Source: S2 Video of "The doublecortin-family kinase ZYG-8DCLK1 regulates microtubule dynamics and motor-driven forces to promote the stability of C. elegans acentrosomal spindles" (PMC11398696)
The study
The authors ask what ZYG-8, a doublecortin-family kinase that binds microtubules, does in the meiotic spindles of C. elegans oocytes, which form without centrosomes. They tag ZYG-8 with GFP and a degron so that adding auxin triggers its rapid destruction in the germ line.

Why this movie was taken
It is the auxin-treated case of a live test on spindles that had already formed; a companion movie shows the vehicle control. emb-30(RNAi) depletes an anaphase promoting complex component to arrest oocytes in metaphase I. The oocyte was dissected directly into medium containing auxin (500 µM) and imaged at once. GFP::tubulin (green) marks microtubules; mCherry::histone (magenta) marks chromosomes, brightened for visibility. GFP::ZYG-8 itself is too dim to be detected at these settings. Single panel, spinning disk confocal, maximum intensity projection of a stack with 1 µm steps. The printed clock runs from 0.0 to 15.0 min over 31 frames, so about 30 s apart (the methods say 20 s). Scale bar 5 µm.

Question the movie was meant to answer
What, if anything, happens to an already formed, metaphase-arrested spindle and its chromosomes when ZYG-8 is removed?

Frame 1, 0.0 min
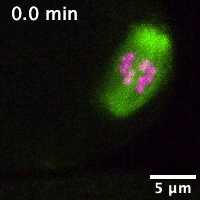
The oocyte holds a bipolar, acentrosomal metaphase I spindle, the starting point for asking whether ZYG-8 is needed to maintain a structure already built. From other work, C. elegans oocytes lack centrosomes: microtubules assemble around the chromosomes, kinesin-12 KLP-18 helps sort minus ends outward, and dynein and ASPM-1 help focus them into poles. The six bivalents then align mid-spindle, with microtubule bundles running along their sides. Motor forces and crosslinkers must stay balanced to hold spindle length and shape. Depleting EMB-30 blocks APC-driven cohesin release, so homologs should remain joined and anaphase should not confound the test. Auxin now targets ZYG-8 for destruction, but its loss cannot be seen directly here.

At this first time point, tubulin forms an elongated body roughly 10–11 µm long, richest at its two ends, so both poles are present. One pole is broader and holds more microtubule signal, partly perhaps because the spindle is tilted. The bivalents occupy the middle in two groups lying side by side across the spindle, each stretched roughly along its axis. That gap is not homolog segregation, which would separate chromosomes toward the poles; it probably reflects bivalents spread around the spindle's midregion and flattened by projection. Depletion has probably only begun.

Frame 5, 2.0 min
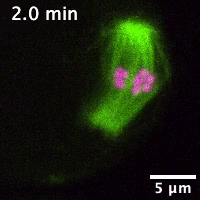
The spindle is probably losing its force balance: within two minutes it has lengthened and buckled while keeping two poles. Its end-to-end length rises steadily from about 10.7 to 13 µm, its pole centres separate from about 7 to 9.7 µm, and the two halves now meet at an angle near the chromosomes. A microtubule bundle has separated from the side of the brighter pole and bows outward, as if lateral crosslinking were weakening or the bundle were being pushed outward. My guess is that losing ZYG-8 leaves outward sliding by motors such as KLP-18 or kinesin-5 BMK-1 under-restrained, or makes microtubules less stable.

The bivalents stay mid-spindle and draw into shorter clusters rather than parting toward the poles, so this is not anaphase-like segregation. A tilted spindle rotating into the imaging plane could explain part of both the lengthening and the chromosome compaction, but rigid rotation cannot produce the bend. Neither the bend nor the bowed bundle is diagnostic, because the companion vehicle spindle also skews this far and bows outer bundles while staying about 10–11.5 µm long. The lengthening is therefore the more telling change, although auxin has had little time to act.

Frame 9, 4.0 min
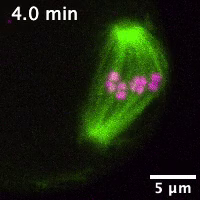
The spindle first keeps lengthening and then loosens sideways, while both poles hold. Its pole centres separate by about 1 µm more, to 10.7 µm, but all of this comes by 3 min, after which length holds steady. Width at the chromosomes also grows by about 1 µm, from roughly 6.5 to 7.5 µm with the bowed bundle included. Microtubules resolve into separate curved bundles with dimmer gaps between them. Tubulin stays concentrated at both poles and increases at the dimmer one, so pole focusing persists and microtubules probably accumulate there. This supports weakened cohesion between bundles, or compressive load bowing them outward; reduced lateral bundling after ZYG-8 loss is my guess. Apart from the spindle, a faint microtubule strand forms along the oocyte edge a few micrometres beyond the dimmer pole.

The bivalents spread with the bundles: one separates from its neighbours by about 3 min and sits beside the outer bundle. Several show two lobes along the spindle axis, as expected if homologs remain joined, and none moves toward a pole. The earlier apparent compaction was therefore probably tilt and overlap. Rotation about the long axis could exaggerate the widening.

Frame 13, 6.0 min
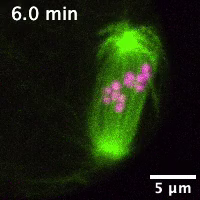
Part of the spindle's lateral scaffold gives way, and the spindle then lengthens unequally on its two sides. The bowed outer bundles lose their continuous path past the chromosomes between about 5 and 5.5 min, leaving a faint strand beside the bivalents, while bundles at the brighter pole splay and curl back around it. As they give way, the spindle straightens and its midregion narrows again, as expected if bundles bent under compression were released. Breakage, unbundling or depolymerization could each do this; a bundle leaving the imaged volume is less likely, given the curling.

Pole-centre spacing holds near 10.5 µm until 5 min, then gains about 1 µm in the next minute. This growth falls on the dimmer pole's side, so outward sliding or microtubule growth is probably stronger there, or the bivalents have been drawn toward the other pole. The dimmer pole fills with tubulin until it nearly matches the brighter one, and it ends a parallel array, while the brighter pole carries stray arcs. Faint microtubules also fan from the dimmer pole into the cytoplasm.

About six bivalents can be made out, most still two-lobed, so homologs appear joined. Their axial spread grows from about 3.5 to 5 µm and the plate tilts: one group sits closer to the brighter pole, the other farther away. The set as a whole now lies off-centre, toward the brighter pole, probably because opposing forces have become unequal.

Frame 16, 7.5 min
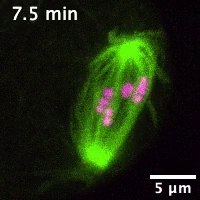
The spindle is not collapsing: it reopens into a bipolar cage of separate microtubule bundles, so the loss of outer bundles was local. From 6.5 min, bundles and dim gaps become clearer, and by 7.5 min bundles run past the bivalents on both sides and between the two groups. The midregion widens from about 6 to 7 µm, while pole-to-pole distance gains less than half a micron. Bundles still converge on both poles, so focusing activity, probably dynein with ASPM-1, still works. The lasting defect appears to lie in holding bundles side by side; better focus or rotation may sharpen some gaps. A few stray bundles still project outside the brighter pole. The dimmer pole now abuts the oocyte edge and appears joined to the strand of microtubules running along it, which could be captured cortical microtubules or new growth from the pole.

The bivalents stay staggered, one group nearer the brighter pole and the other strung along the axis just beyond mid-spindle. Lobes stay paired where resolvable, so this is misalignment, not anaphase. My guess is that the loosely coupled bundles no longer balance forces across the whole plate.

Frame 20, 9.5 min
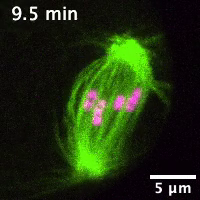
The spindle is loosening further: it widens and lengthens together as thick bundles divide into thinner ones that curve between the poles. Width at the chromosomes rises from about 7 to 8 µm, and pole-centre spacing by roughly 0.7 µm. The stout bundle linking the bivalents near the brighter pole to the opposite pole opens into separate strands by 9 min. By 9.5 min some of these fan out beside that pole instead of converging, while tubulin at the brighter pole spreads into a broad cap and shoulder. So focusing is less secure than I said at 7.5 min, although both poles persist. A bundle beside the dimmer pole, distinct from 8.5 min, bows outward. Weakened bundling with continued outward sliding would fit, but is inferred.

The bivalents nearest the brighter pole shift back almost 1 µm toward mid-spindle, reducing the stagger. Kinetic balancing of chromosome forces therefore probably still operates, though rotation about the long axis could contribute to both the realignment and the widening. No anaphase-like segregation is visible.

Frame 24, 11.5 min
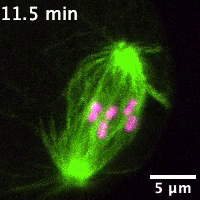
The spindle's lengthening slows while it still widens slightly, and its microtubules reorganize around the poles. Pole-centre spacing gains less than half a micron, to about 12.7 µm, and midregion width reaches about 8.6 µm by 10.5 min and then holds, so outward forces are now nearly balanced. The brighter pole draws its broad cap into a tighter focus, and bundles again converge on the opposite pole, so the loosened focusing at 9.5 min was a reversible fluctuation. Yet lateral cohesion remains poor. Beside the dimmer pole, a bowed bundle swings outward by 10.5 min and is replaced by a spray of shorter, free-ended bundles, while one at the brighter pole becomes straighter and thicker. These could be detached spindle bundles or new pole-anchored growth; incomplete capture after ZYG-8 loss is my guess.

An elongated chromatin mass resolves into two bodies along the axis. The upper is itself two-lobed, so these are probably two overlapping bivalents coming apart, not homologs separating. The axial stagger otherwise persists, so the earlier realignment has stalled.

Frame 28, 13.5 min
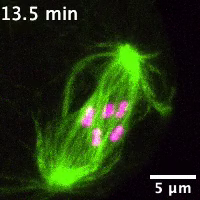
The spindle's lengthening speeds up again: pole-centre spacing climbs steadily from about 12.7 to 14 µm, roughly 0.7 µm per minute, so the near balance of outward forces held only briefly. The bivalents stay near the midpoint as a set, so both half-spindles lengthen about equally. Its lateral cohesion fails further. Several outer bundles merge into a thick arc at the brighter pole that bows away, leaving a wide gap and no clear path to the opposite pole. The remaining bundles narrow around the bivalents.

The dimmer pole spreads sideways and a thick bundle entering it bends sharply, probably because the pole shifts faster than attached microtubules can realign. Sliding poorly restrained after ZYG-8 loss fits, as does microtubule growth in both halves; rotation into the imaging plane could add length but would not detach the arc.

The bivalents' stagger grows by about half a micron along the axis, yet several remain two-lobed, consistent with joined homologs being misaligned rather than segregating. A sixth bivalent briefly emerges beside the outermost one, then overlaps it again.

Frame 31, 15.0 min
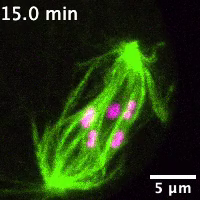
The spindle keeps elongating while its interior separates into discrete bundles. Pole-centre spacing climbs steadily from about 14 to 15.3 µm, roughly 8 µm more than at the start and about double. The brighter pole stays compact, but the dimmer one fans wider along the oocyte edge around a bright core, so focusing there is weakening. The arc beside the brighter pole thins and straightens toward bundles from the dimmer pole, as a strand pulled taut between diverging poles would. It may therefore never have fully detached, as I suggested at 13.5 min. Free-ended bundles still project outside both poles.

A gap opens around the central bivalent, which now looks round rather than two-lobed, probably because it has turned end-on and lost some lateral microtubule contact. The bivalents' axial stagger grows by about another 0.8 µm, but no two sets move toward opposite poles. Over 15 minutes, this formed spindle lost its length control, bundle cohesion and chromosome alignment, but not bipolarity. The companion vehicle spindle keeps its pole spacing between about 6.5 and 8 µm over the same time, which favours ZYG-8 loss as the cause. Under-restrained outward sliding fits, though the motor is a guess.

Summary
C. elegans oocyte spindles form without centrosomes. From other work, sorting motors, crosslinkers and pole-focusing factors together set their length and shape. Here, an already bipolar, metaphase-arrested spindle changed progressively in auxin. It lengthened and bent by 2 min, and its midregion loosened into separate bundles by 4 min. Some bowed bundles lost continuity around 5–5.5 min and the bivalent plate skewed toward one pole, but a bipolar cage was evident at 7.5 min. Pole focus loosened at 9.5 min and tightened by 11.5 min, while free-ended bundles projected outside the poles. Lengthening slowed at 9.5–11.5 min, then sped up to about 0.7 µm per minute. By 15 min, discrete bundles separated by gaps joined one compact pole and one fanned pole. Pole-centre spacing doubled from about 7 to 15 µm, and end-to-end length rose from about 10–11 to 18 µm. Some of the early gain may be tilt. Bivalents became staggered but did not separate toward the poles. Weak lateral bundling with under-restrained outward sliding, microtubule growth, or both, is my best guess.

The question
Largely answered for this oocyte. After auxin addition, a formed spindle elongates, loses bundle cohesion and loses chromosome alignment, yet stays bipolar. The frames at 0.0, 6.0, 11.5 and 15.0 min show this best. The late rise in pole-centre spacing from about 12.7 to 15.3 µm, between 11.5 and 15 min, is the strongest evidence for true lengthening, because the spindle already lay close to the imaging plane. Bivalents mostly remain two-lobed and mid-spindle, arguing against anaphase. The companion vehicle spindle starts at the same pole spacing and keeps it between about 6.5 and 8 µm for 15 min, with bivalents spanning at most about 4 µm along the axis, against more than 6 µm here. It does skew and bow outer bundles at times, so those early signs alone are not specific. A non-arrested auxin-treated companion also splays, misaligns its chromosomes and shows microtubules outside the spindle. ZYG-8 loss is therefore the likely cause, though ZYG-8 itself is undetectable here. Other work also finds rectangular or broken metaphase spindles after ZYG-8 depletion, and some rectangular ones from the tag alone [PMC10775986]. The movie cannot show which force drives the lengthening. Companion movies favour kinesin-5: in auxin, a monopolar klp-18(RNAi) spindle reorganizes and separates chromosomes to opposite sides, but one lacking BMK-1 activity stays a single aster. Against a simple sliding model, ZYG-8 depletion slows elongation in anaphase B [PMC10775986].

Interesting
1. The bivalents' group position is lost and regained. Their average lies near the midpoint at 0–4 min, moves to about 41–44% of the way from the brighter pole at 5–7.5 min, and returns to the midpoint by 10 min, although individuals stay staggered. Group centring may therefore survive while bivalent-by-bivalent alignment fails. Moderately sure; test by 3D tracking of each bivalent, with and without KLP-19, the chromokinesin.

2. Microtubules accumulate outside the spindle. A strand runs along the oocyte edge by 4 min, faint fibres fan into the cytoplasm by 6 min, and free-ended bundles extend from both poles by 11.5 min and persist to 15 min. They could be expelled spindle bundles, captured cortical microtubules or new growth from the poles. Sure they exist, unsure of origin; test by photoactivating spindle tubulin and tracking EBP-2 comets.

3. Total projected spindle tubulin rises about threefold while the vehicle spindle's stays roughly flat, so elongation may involve net polymerization as well as sliding. The histone signal rises by about half, so focus or depth explains part, and bundles that no longer overlap in projection add more. Moderate confidence; strong ZYG-8 depletion also raises spindle tubulin in anaphase B [PMC10775986]. Test with summed 3D tubulin intensity and photobleached marks on each half-spindle: marks moving apart would report sliding, and their recovery turnover.

